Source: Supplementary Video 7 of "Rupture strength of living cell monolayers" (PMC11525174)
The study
The authors grow monolayers of MDCK II dog kidney epithelial cells between two test rods, digest away the collagen substrate so that the sheet is freely suspended, and pull one rod with a motorised manipulator while measuring force. They compare monolayers given drugs that act on actin or myosin, or with altered keratin networks or desmosomes.

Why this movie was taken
It is the vehicle control for the drug experiments (blebbistatin, calyculin, latrunculin B). A wild-type monolayer is kept in DMSO for 20 min, then stretched at a constant rate from time 0. The caption gives 1% per second; a related figure legend on these treatments gives 0.3% per second, so the rate is not fully certain. Single-panel, low-magnification (2x) bright-field view, no fluorescent marker. The Methods state one image per second. The printed clock is in seconds and runs from -1214 s (before stretch) to 400 s. Scale bar 500 µm.

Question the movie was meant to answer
How does a vehicle-treated suspended monolayer look during incubation, and how does it respond to steadily increasing stretch?

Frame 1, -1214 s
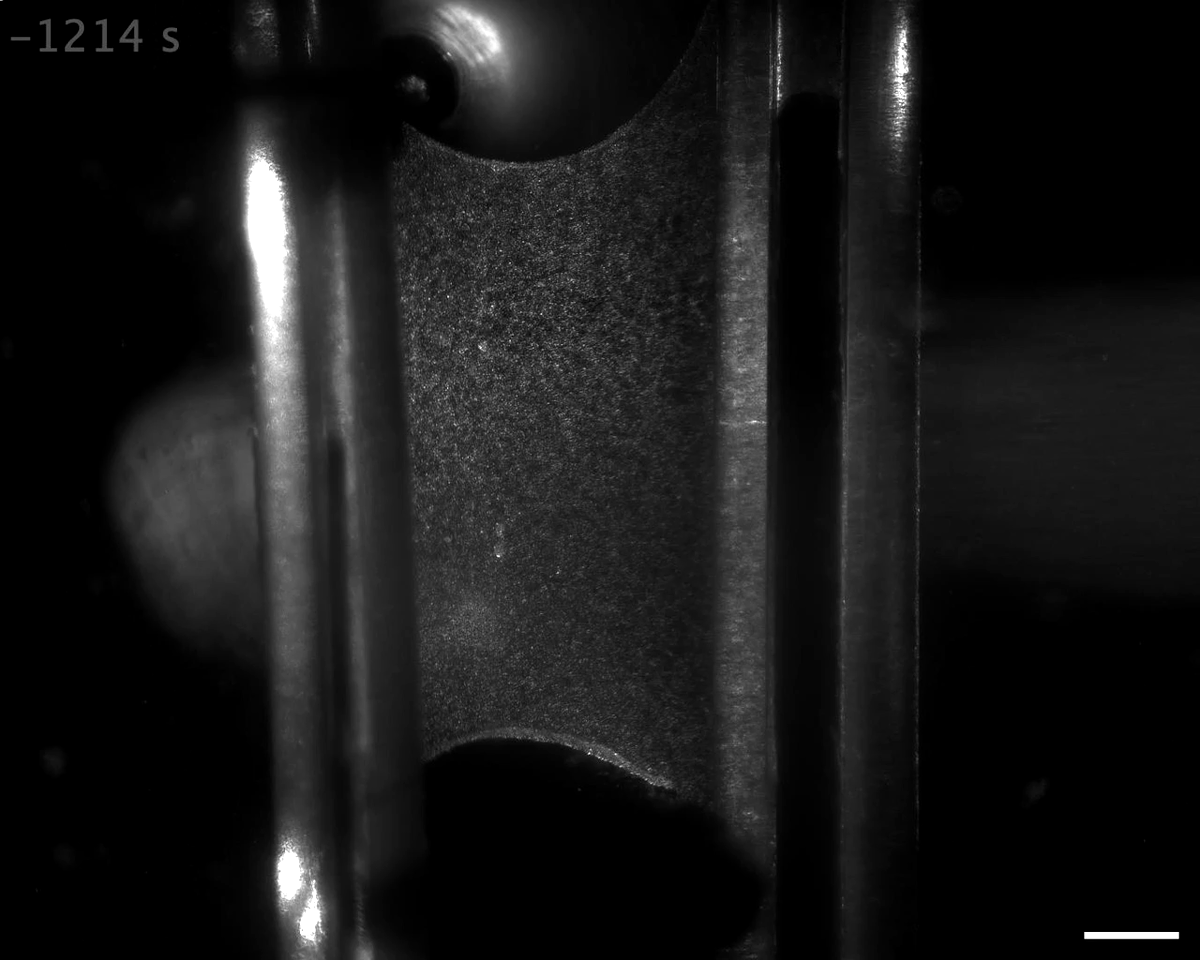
The MDCK monolayer hangs as a living sheet one cell thick between two rods, about 1.6 mm apart by the scale bar. With its collagen digested away, the cells carry the whole load themselves. Each has a cortex of actin and myosin II, coupled to its neighbours through cadherin-based adherens junctions, while desmosomes link the keratin networks from cell to cell. In work on such suspended sheets, myosin sets the resting tension and actomyosin dominates the response to small strain, whereas keratin is recruited at large strain. The coming stretch probes how far this chain of cytoskeleton and junctions holds before cells separate; DMSO alone gives the baseline for the actin and myosin drugs.

At the start of incubation the sheet is intact: fine, continuous granular texture, from light scattered by the cells, spans from rod to rod with no visible hole or tear. Both free edges bow inward, as expected for a sheet under tension along its length and width, so the cells are probably already contractile, although the original collagen outline could contribute to this shape. Individual cells and junctions are not resolved at this magnification, and tension cannot be measured from a single image.

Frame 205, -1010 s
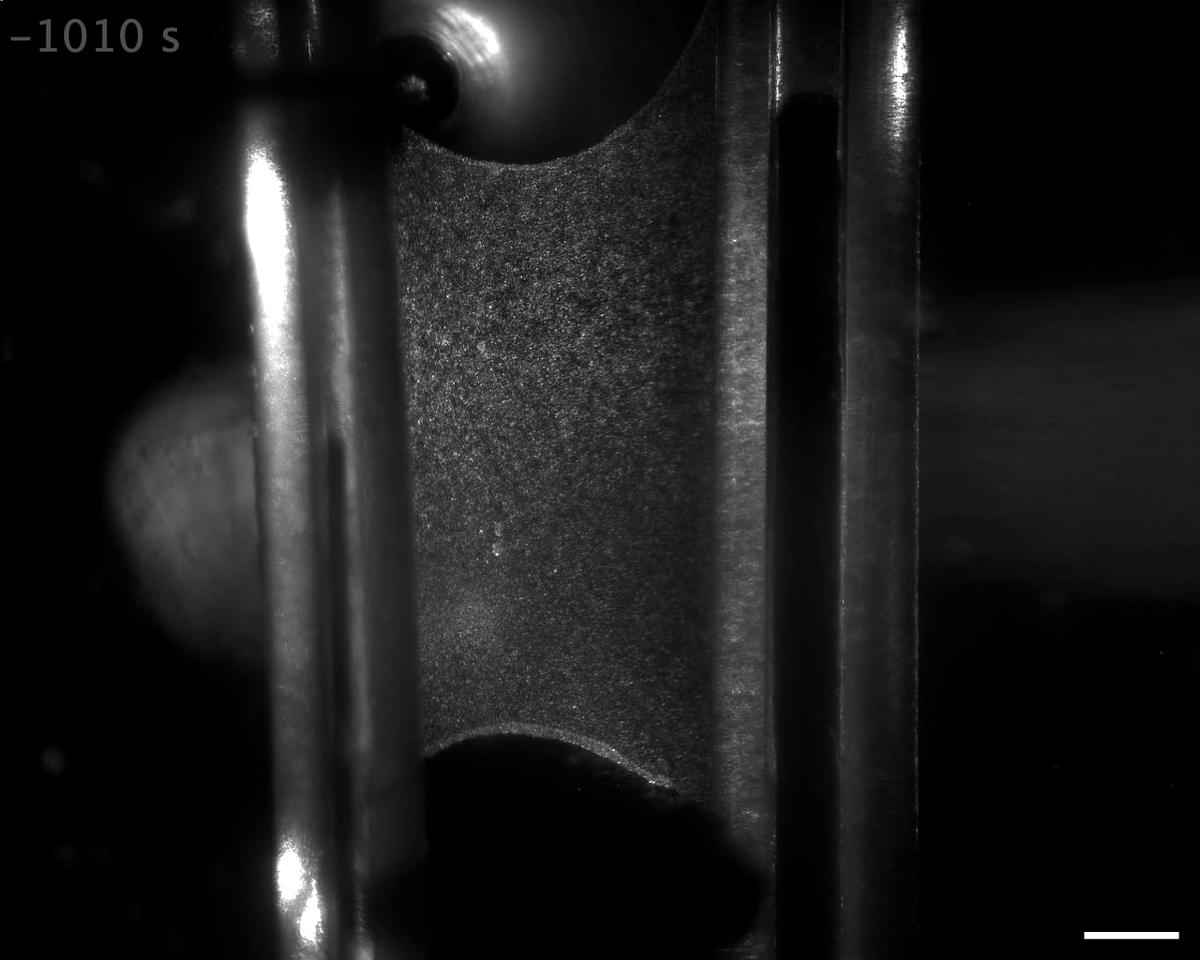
The monolayer stays intact but is contracting slowly. Over the first 200 s or so in DMSO, cells in the mid-sheet draw together along the axis between the rods by about 1.7%: marks near the moving rod travel about 22 µm, one or two cell diameters, toward the fixed rod, while marks near the fixed rod hardly move. One free margin creeps inward by about 20 µm and the cells behind it follow. No hole, tear or detachment appears.

The fixed rod does not move measurably and the other drifts inward by only about 5 µm, so this is tissue movement and not a shift of the view. A contracting middle must be paid for elsewhere: the cells beside the moving rod are probably being stretched, or a little sheet is drawn off the rod. Myosin pulling through the junctions is the likeliest motor, since in other MDCK monolayers tension depends on myosin contractility (PMC4043320), but no force is shown. A settling after mounting or adding the vehicle could contribute. The fine speckle looks slightly crisper by the end, which a small focus shift would also explain.

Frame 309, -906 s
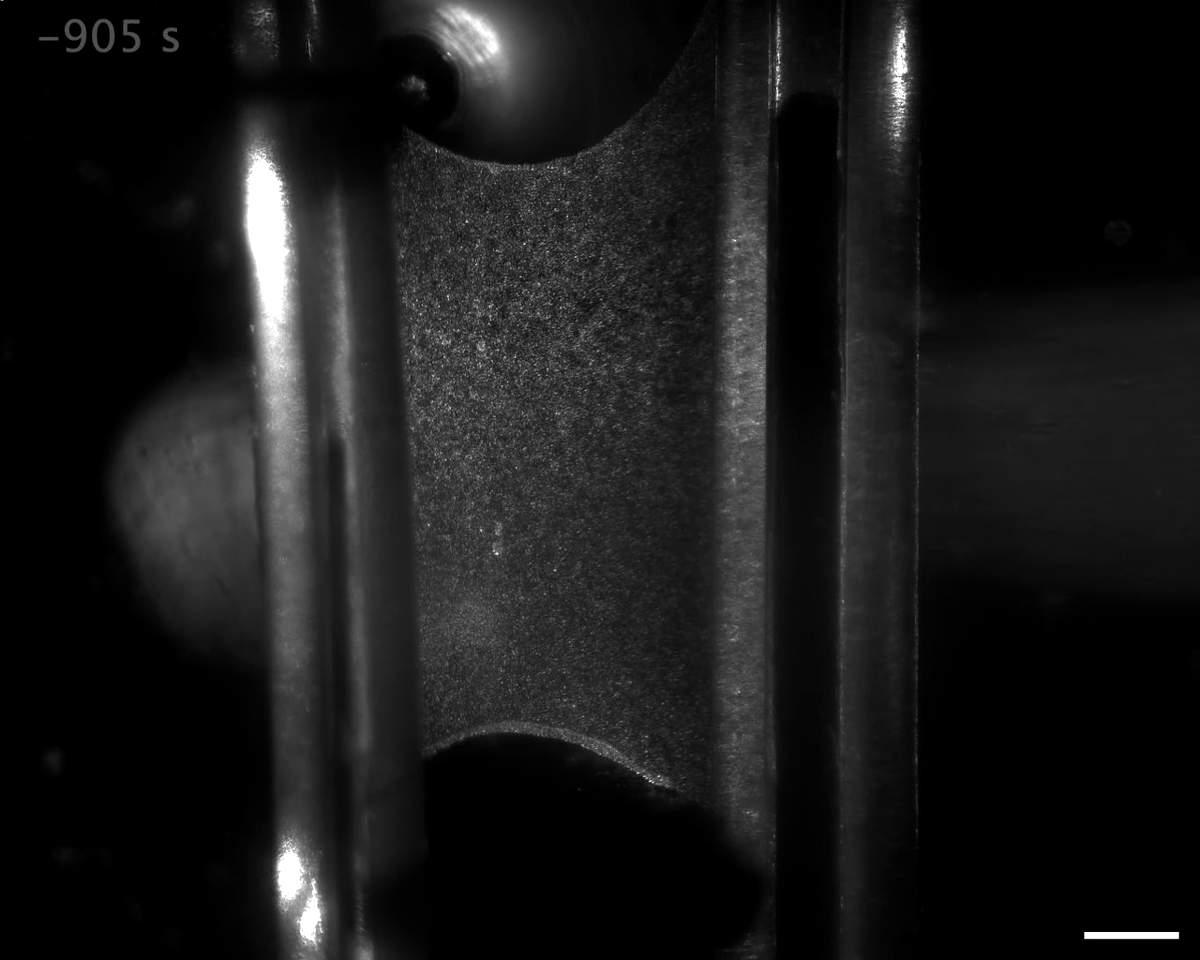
The monolayer keeps contracting, but more slowly: over these 100 s the mid-sheet shortens by only about another 0.5%, against about 1.7% in the first 200 s. The small bright clusters, probably rounded or dying cells or debris attached to the sheet, shift by no more than about 5 µm, and no gap opens.

The free edges are informative because cells there have neighbours on one side only. An imbalance between the pull along the margin and the tension of the sheet behind it should slowly shift the curve. The margin that had crept inward advances only about 5 µm more, so contractile and elastic forces are coming closer to balance without having reached it, although this cannot reveal how large they are. The early, faster movement therefore looks like a decaying adjustment, perhaps to mounting or to the added vehicle, on top of a slow contraction. The speckle's grain varies slightly without a lasting trend, and rearrangements between single neighbours would be too small to see here.

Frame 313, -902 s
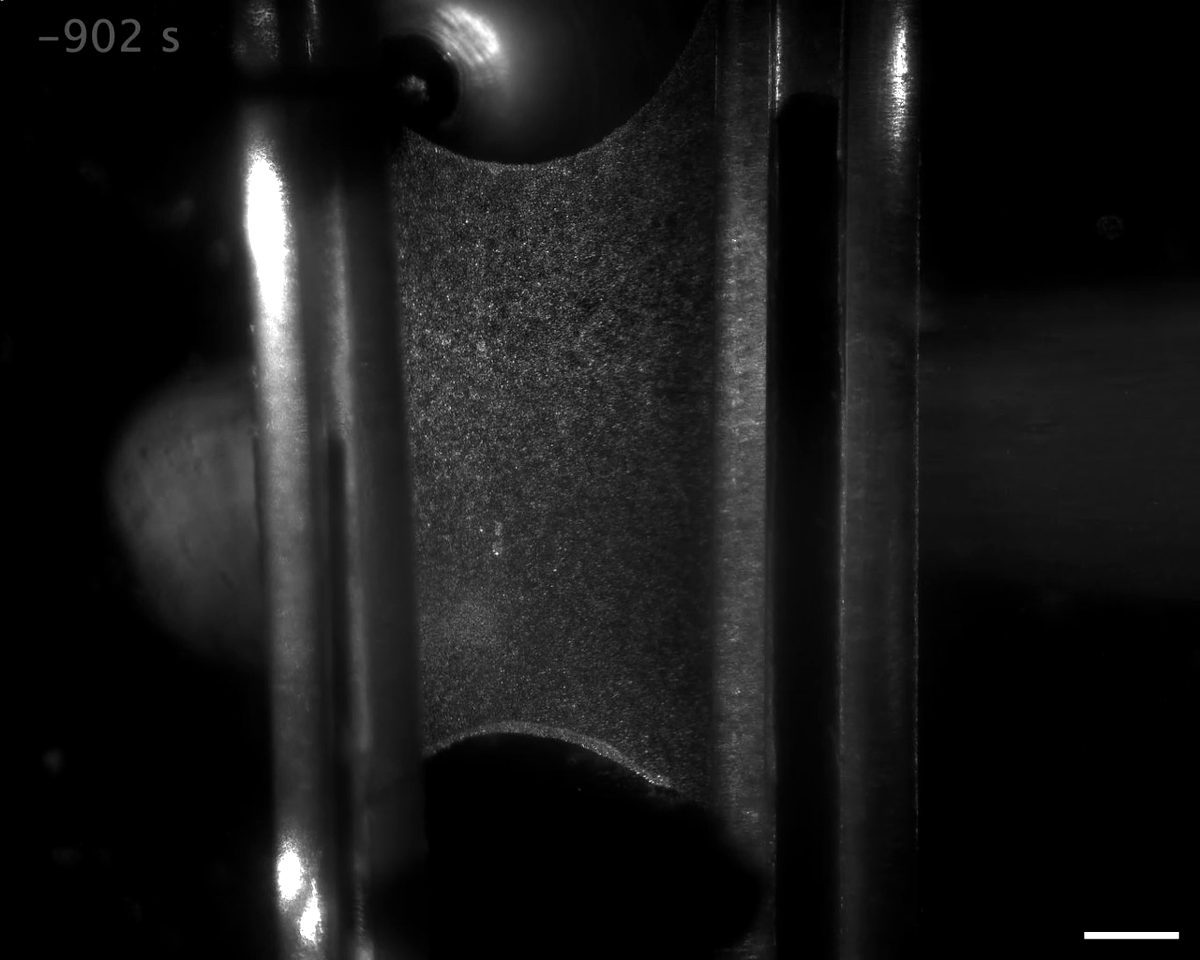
The monolayer does not visibly change over these three seconds. Both free margins keep their curves, the span between the rods is the same, and the small bright clusters within the sheet hold their places. The slightly crisper grain across the sheet is no greater than its earlier flicker, so it is more likely a small focus change than a change in cell shape.

The short interval mainly argues against sudden failure. If cell-cell junctions had given way over a large area, the tensed sheet would probably recoil within seconds and open a gap, and none appears. Slower processes, such as renewal of cortical actin and myosin or neighbour exchange, would barely progress in this time and cannot be judged here. The vehicle-treated cells therefore remain cohesive at their resting length.

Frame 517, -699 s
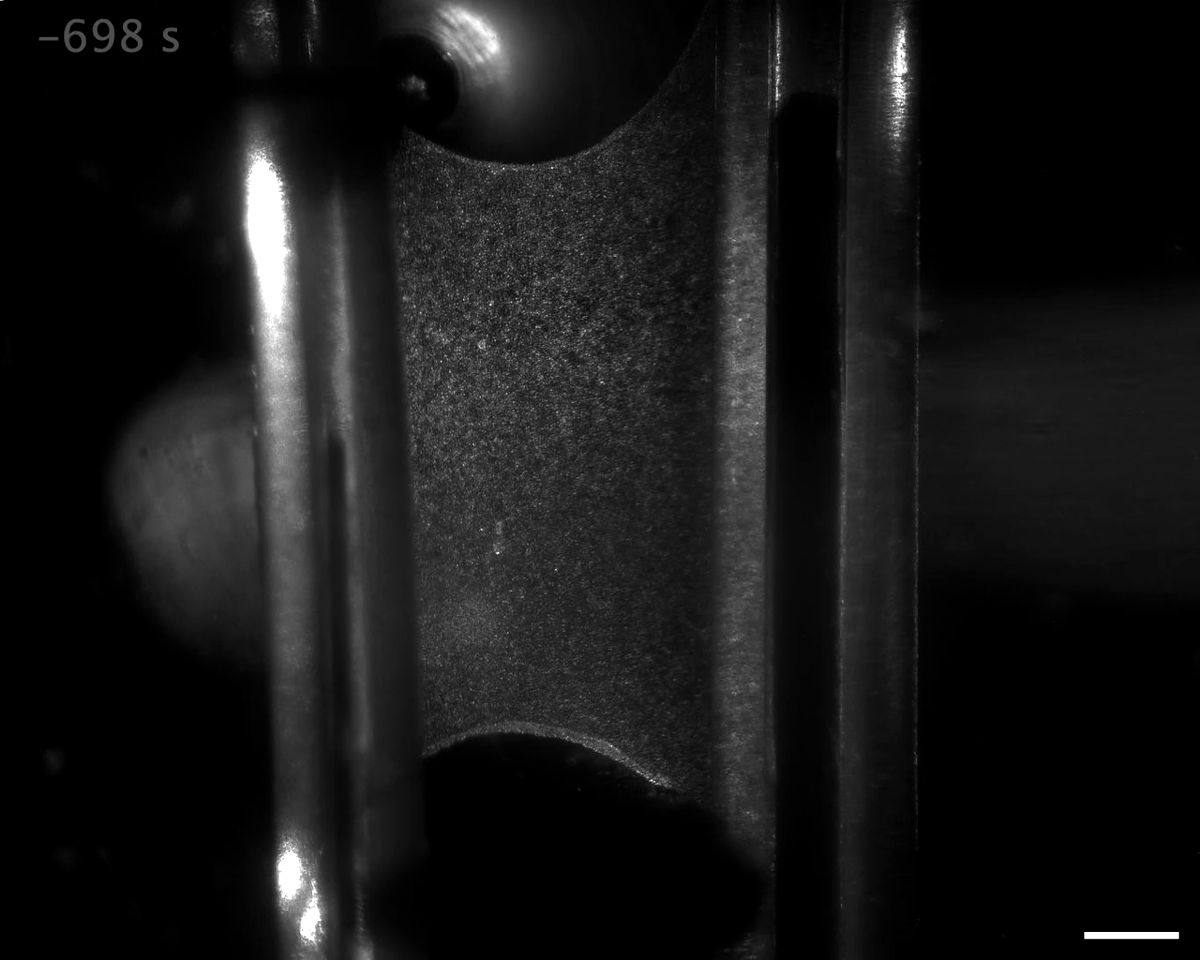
The monolayer remains cohesive and contracts only slowly over another 200 s, more than eight minutes into DMSO. Cells in the mid-sheet draw together along the rod axis by roughly another 0.6%, and the sheet as a whole slides about 5 µm away from one free margin, less than a cell diameter. Both margins themselves hold to within a few micrometres, and no gap opens.

The slowing is what this interval adds. In other work, stress in suspended MDCK sheets relaxes largely within about a minute after a stretch, through actomyosin remodelling. Disturbances from mounting or adding the vehicle have therefore probably had time to dissipate, so the contraction that persists is more likely to come from ongoing myosin activity. That remains a guess, because no force is shown.

The grain looks slightly softer and a small irregularity on one margin less distinct, but both are subtle enough to be focus effects and do not establish a change in cell shape.

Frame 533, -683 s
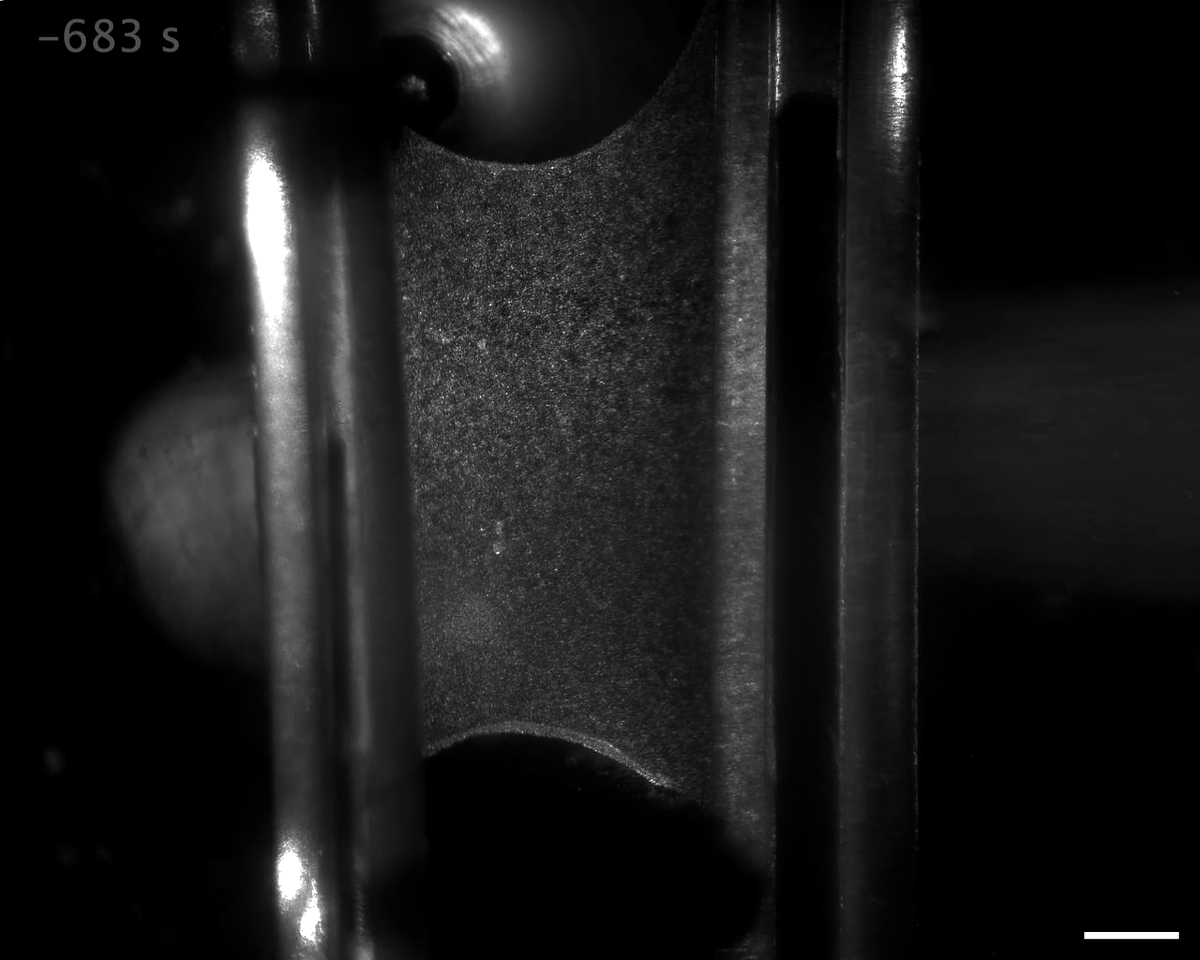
The monolayer shows no visible change in shape over these 15 seconds. Its span and both inward-bowed margins hold, the small bright clusters stay in place, and no gap opens between cells, so tension and cohesion still appear balanced at resting length.

The grain across the sheet, which had softened by the previous note, becomes crisper again within a few seconds, while the margins and clusters do not move. That quick reversal weakens any reading of the softening as gradual flattening or swelling of the cells. A coordinated change in cell surface shape across the tissue, driven for example by a pulse of myosin activity, is conceivable, but it would probably also tug on the free margins. A small change in focus, or the sheet drifting slightly in depth, is the simpler explanation. Cortical actin and myosin are probably still turning over beneath this steady outline, unseen at this magnification.

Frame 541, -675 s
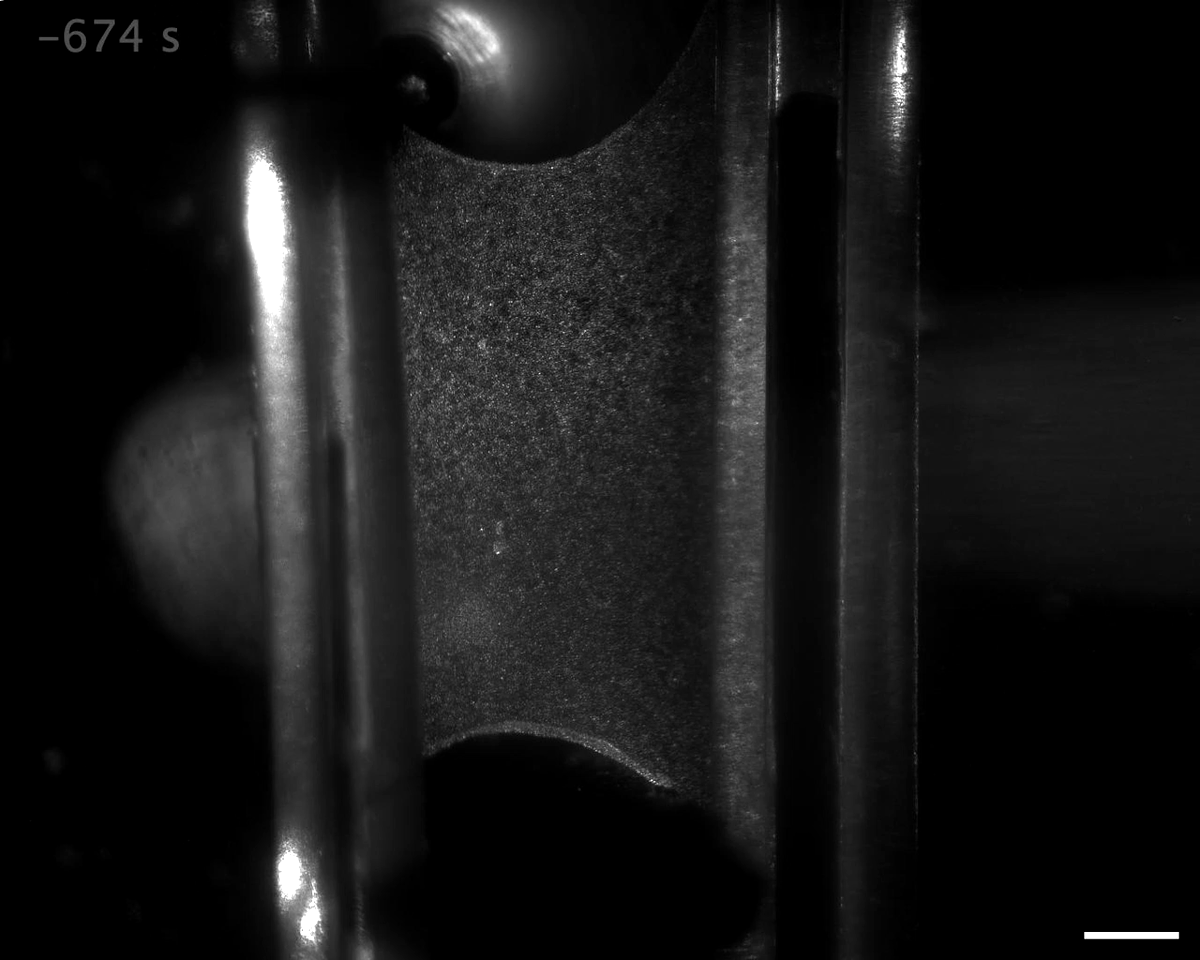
The monolayer does not visibly change over these nine seconds: its span, both inward-bowed margins and the small bright clusters hold their places, and the cells stay joined to each other and to both rods. The grain softens slightly again with no matching movement of the margins. Having now gone both ways within seconds, it fits a small focus or depth fluctuation better than a change in cell shape.

The attachment at the rods matters because any tension the cells generate must pass through it, and slippage there would probably draw the nearby sheet inward. No such shift appears on either side, so the steady outline is consistent with firm anchorage as well as intact cell-cell junctions. Nine minutes into DMSO, the cells show no sign that the vehicle weakens either, although a small change in myosin-driven tension would remain invisible between fixed rods.

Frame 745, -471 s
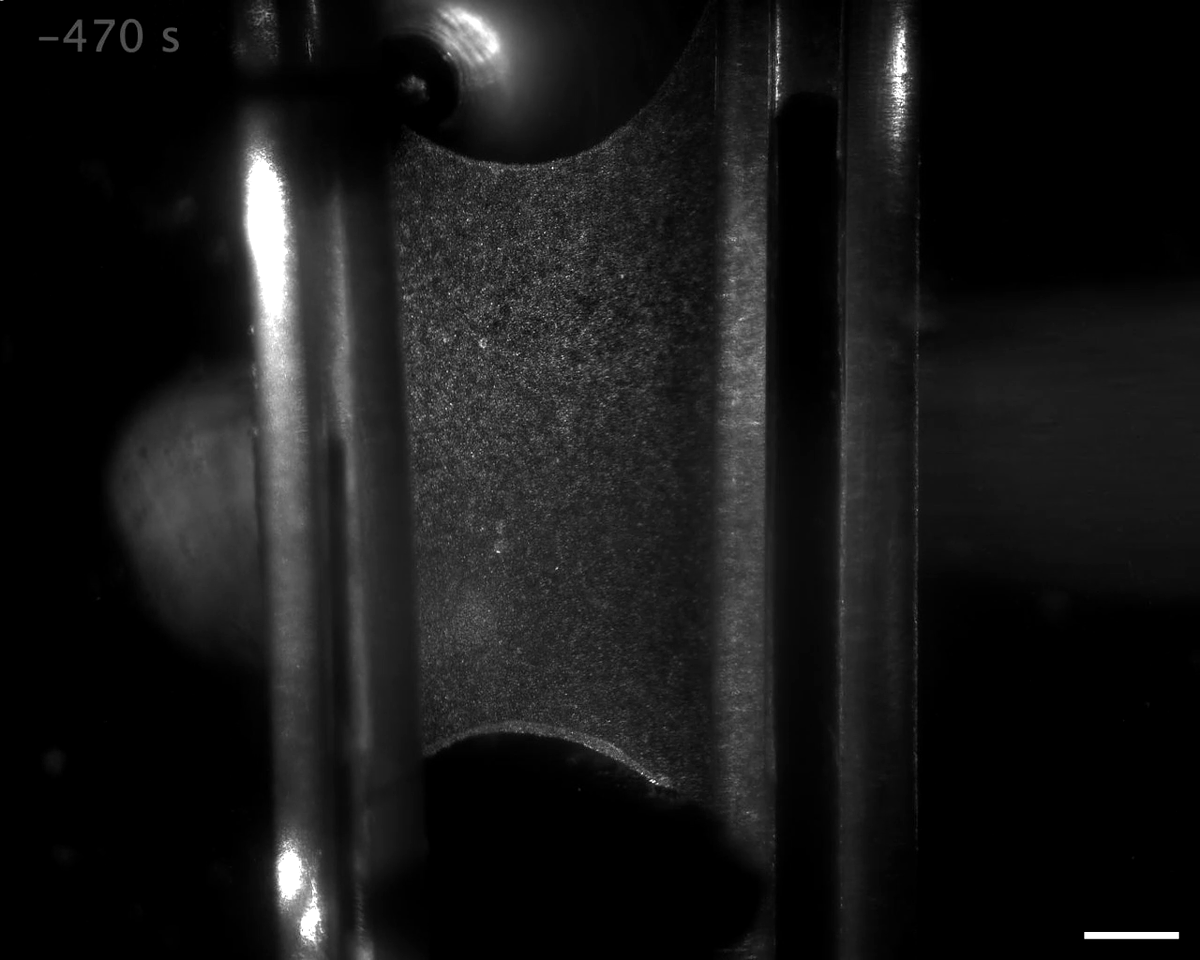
The monolayer goes on contracting gently through another 200 s, so after more than twelve minutes in DMSO it is neither slackening nor losing cohesion. Cells in the mid-sheet draw together along the rod axis by about another 0.6%, marks on both sides moving a few micrometres toward the middle. The cells also creep sideways together, away from one margin: the ring-like mark drifts about 10 µm that way and the bright clusters about half as much, so the sheet deforms slightly and does not move as a rigid piece.

The ring-like mark looks more distinct by the end. It could be material rounding up or being pushed out of the layer, but at roughly 40 µm it seems too large for a single MDCK cell. A small cluster or attached debris is more likely, and a focus change could explain its sharper rim. No gap opens beside it, so any cell loss there has not visibly breached the sheet.

The vehicle is an unlikely cause of large shape changes in drug-treated sheets, though it does not exclude subtler effects on tension.

